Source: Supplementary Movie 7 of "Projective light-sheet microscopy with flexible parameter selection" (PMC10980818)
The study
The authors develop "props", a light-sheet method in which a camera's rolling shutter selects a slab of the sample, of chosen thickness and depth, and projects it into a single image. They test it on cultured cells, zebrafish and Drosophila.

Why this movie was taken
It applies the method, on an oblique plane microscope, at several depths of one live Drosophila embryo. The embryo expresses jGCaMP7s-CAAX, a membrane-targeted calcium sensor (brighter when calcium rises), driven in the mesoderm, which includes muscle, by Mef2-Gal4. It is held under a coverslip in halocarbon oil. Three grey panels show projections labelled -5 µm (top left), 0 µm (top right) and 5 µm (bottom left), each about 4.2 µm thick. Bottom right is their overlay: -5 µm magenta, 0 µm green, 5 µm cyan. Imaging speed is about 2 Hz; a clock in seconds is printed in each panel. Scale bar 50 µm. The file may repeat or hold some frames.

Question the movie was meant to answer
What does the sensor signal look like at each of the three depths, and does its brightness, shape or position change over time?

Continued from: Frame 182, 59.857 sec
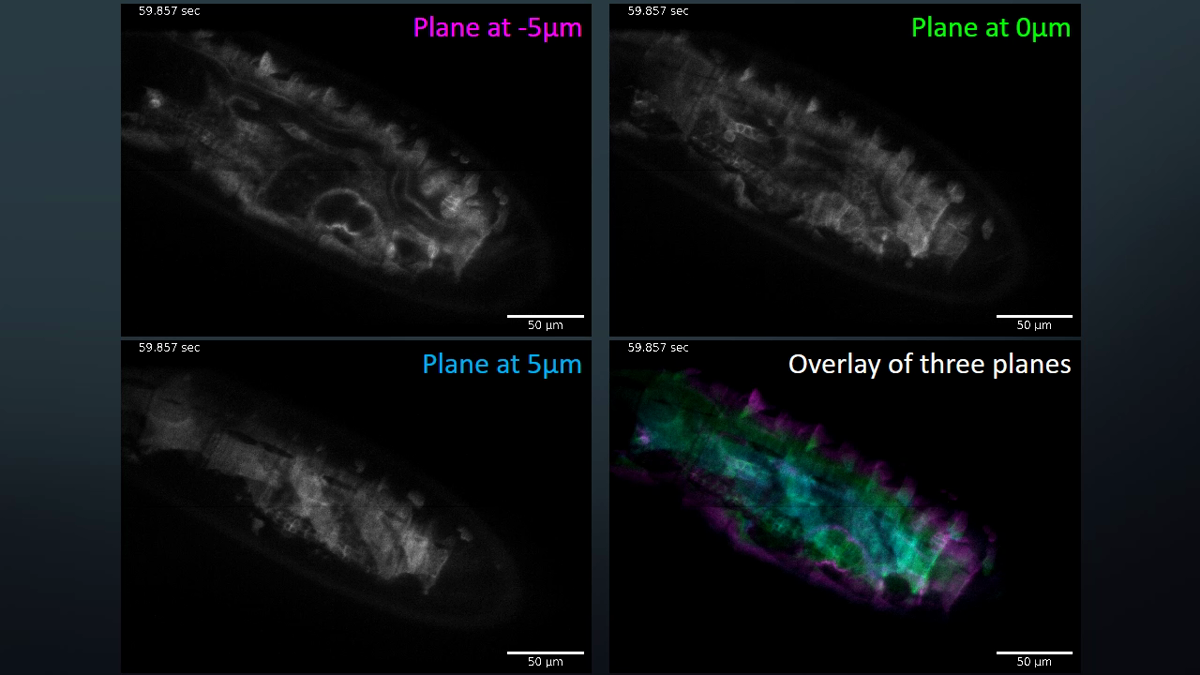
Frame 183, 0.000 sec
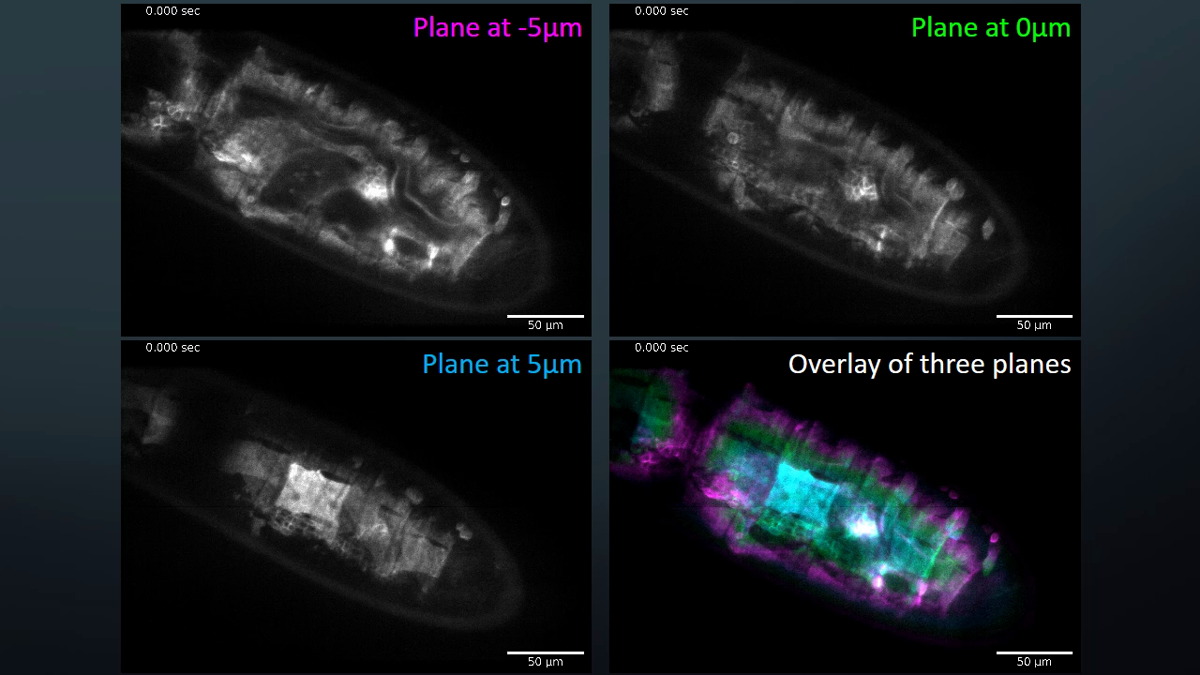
The embryo has not jumped to a new state: the clock returns from 59.857 to 0.000 s and the opening scene reappears, so the recording is repeating. The bright first block, open gap and bright central cluster are therefore the starting condition, not a sudden calcium rise, contraction or gut movement.

Comparing the two ends is still useful. The trunk began with its wall folded at the gap and one block highly active, and ended with that fold closed and the 5 µm signal lower and more diffuse. Light from muscle-free parts of the embryo also fell by half or more over the minute, so bleaching explains part of that drop. The gut chamber that ended two-lobed at -5 µm was already there at the start, round and smooth beside the compact cluster, so its new shape fits visceral constriction rather than arrival from elsewhere.

The intervening minute showed mostly local, reversible twitches, from patchy motor drive or the muscle's own activity, plus one wave of indentation that crossed the trunk at about 9–13 s. The opening block was near its greatest length in this first frame and shortened only afterwards, so early calcium activation is a better reading than mid-contraction.

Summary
Late-embryo body-wall muscles shorten when depolarisation raises calcium and lets myosin pull on actin; they re-extend once calcium is cleared. Here one segment-like block, already bright at 0 s, brightened further and shortened from about 40 to 27 µm by 1.5 s, and had lengthened by 2.5 s. Muscle beyond the gap contracted from 5 s and relaxed by about 13 s, while a rim cluster flared repeatedly. From 9 to 13 s a crease in the body wall travelled block by block from the gap to the body-wall end, covering about 90 µm in 1.5 s at its fastest; the first block's calcium rose as it passed. A group on the scalloped side contracted at 15–17 s, and activity was briefly shared across the trunk at 19–21 s. The strongest pinch came at 34–37 s, when an oblique band crossing the first block, a different fibre set from the one that twitched first, shortened from about 62 to 33 µm, buckled inward and crossed all three slabs; it recoiled by about 40 s. The block near the body-wall end contracted at 49–54 s. Gut chambers constricted from 31 s and again from 56 s. Mostly sporadic twitches with one partial wave fit a motor circuit that is still maturing: late embryos are known to go from myogenic twitches to uncoordinated bursts, then partial and complete waves (PMC3631234). The movie does not show nerve activity, so motor drive and intrinsic muscle activity cannot be separated. The later return to 0 s is a file repeat.

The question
Partly answered. At 5 µm, the sensor outlines broad superficial muscle blocks and rows of small cells; at 0 µm, deeper portions of muscle, edges and small cells; at -5 µm, the scalloped rim and gut-like chambers. Brightness, shape and position all change. At 0–1.5 s high calcium and shortening overlap, and at 34.2–34.7 s the oblique band brightens with little shortening and then contracts. Fast, local brightening in a nearly stationary block supports a real calcium rise. At 11.1 s the first block's signal added over all three slabs rises by about a third, which a change of depth between slabs would not give. Elsewhere, movement between slabs and membrane crowding also change brightness. The whole recording dims with time, including outside muscle, so calcium levels early and late cannot be compared directly.

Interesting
First, a crease crossed the trunk at 9–13 s, while similar folds at 23–29 and 58 s stayed at the gap. Confidence is high that the crease travelled, moderate that sequential contraction drove it, because calcium rose clearly in only one block; a fluid pulse could contribute. Whole-volume imaging with motor neurons silenced would test this.

Second, the first block holds two fibre sets that fire separately: the lengthwise fibres at 0–3, 11 and 21 s, the oblique band near 7, 13, 26, 34 and 46 s. The band brightened several times without large shortening but contracted strongly only at 34–35 s, so it may need a threshold. Confidence is high for the separation, low for the threshold. Labelling single muscles, with a calcium-insensitive membrane marker, would help.

Third, gut chambers shrank around both body-wall contractions, but one began shrinking about 3 s before the pinch at 35 s, another reappeared at 54 s while the wall was still contracted, and it constricted at 56–60 s as the wall relaxed. Body-wall pressure alone therefore does not explain gut shape. Confidence is moderate that visceral muscle contracts by itself; tissue leaving the slab could mimic part of it. Separate gut and body-wall labels, with visceral muscle selectively silenced, could distinguish these.

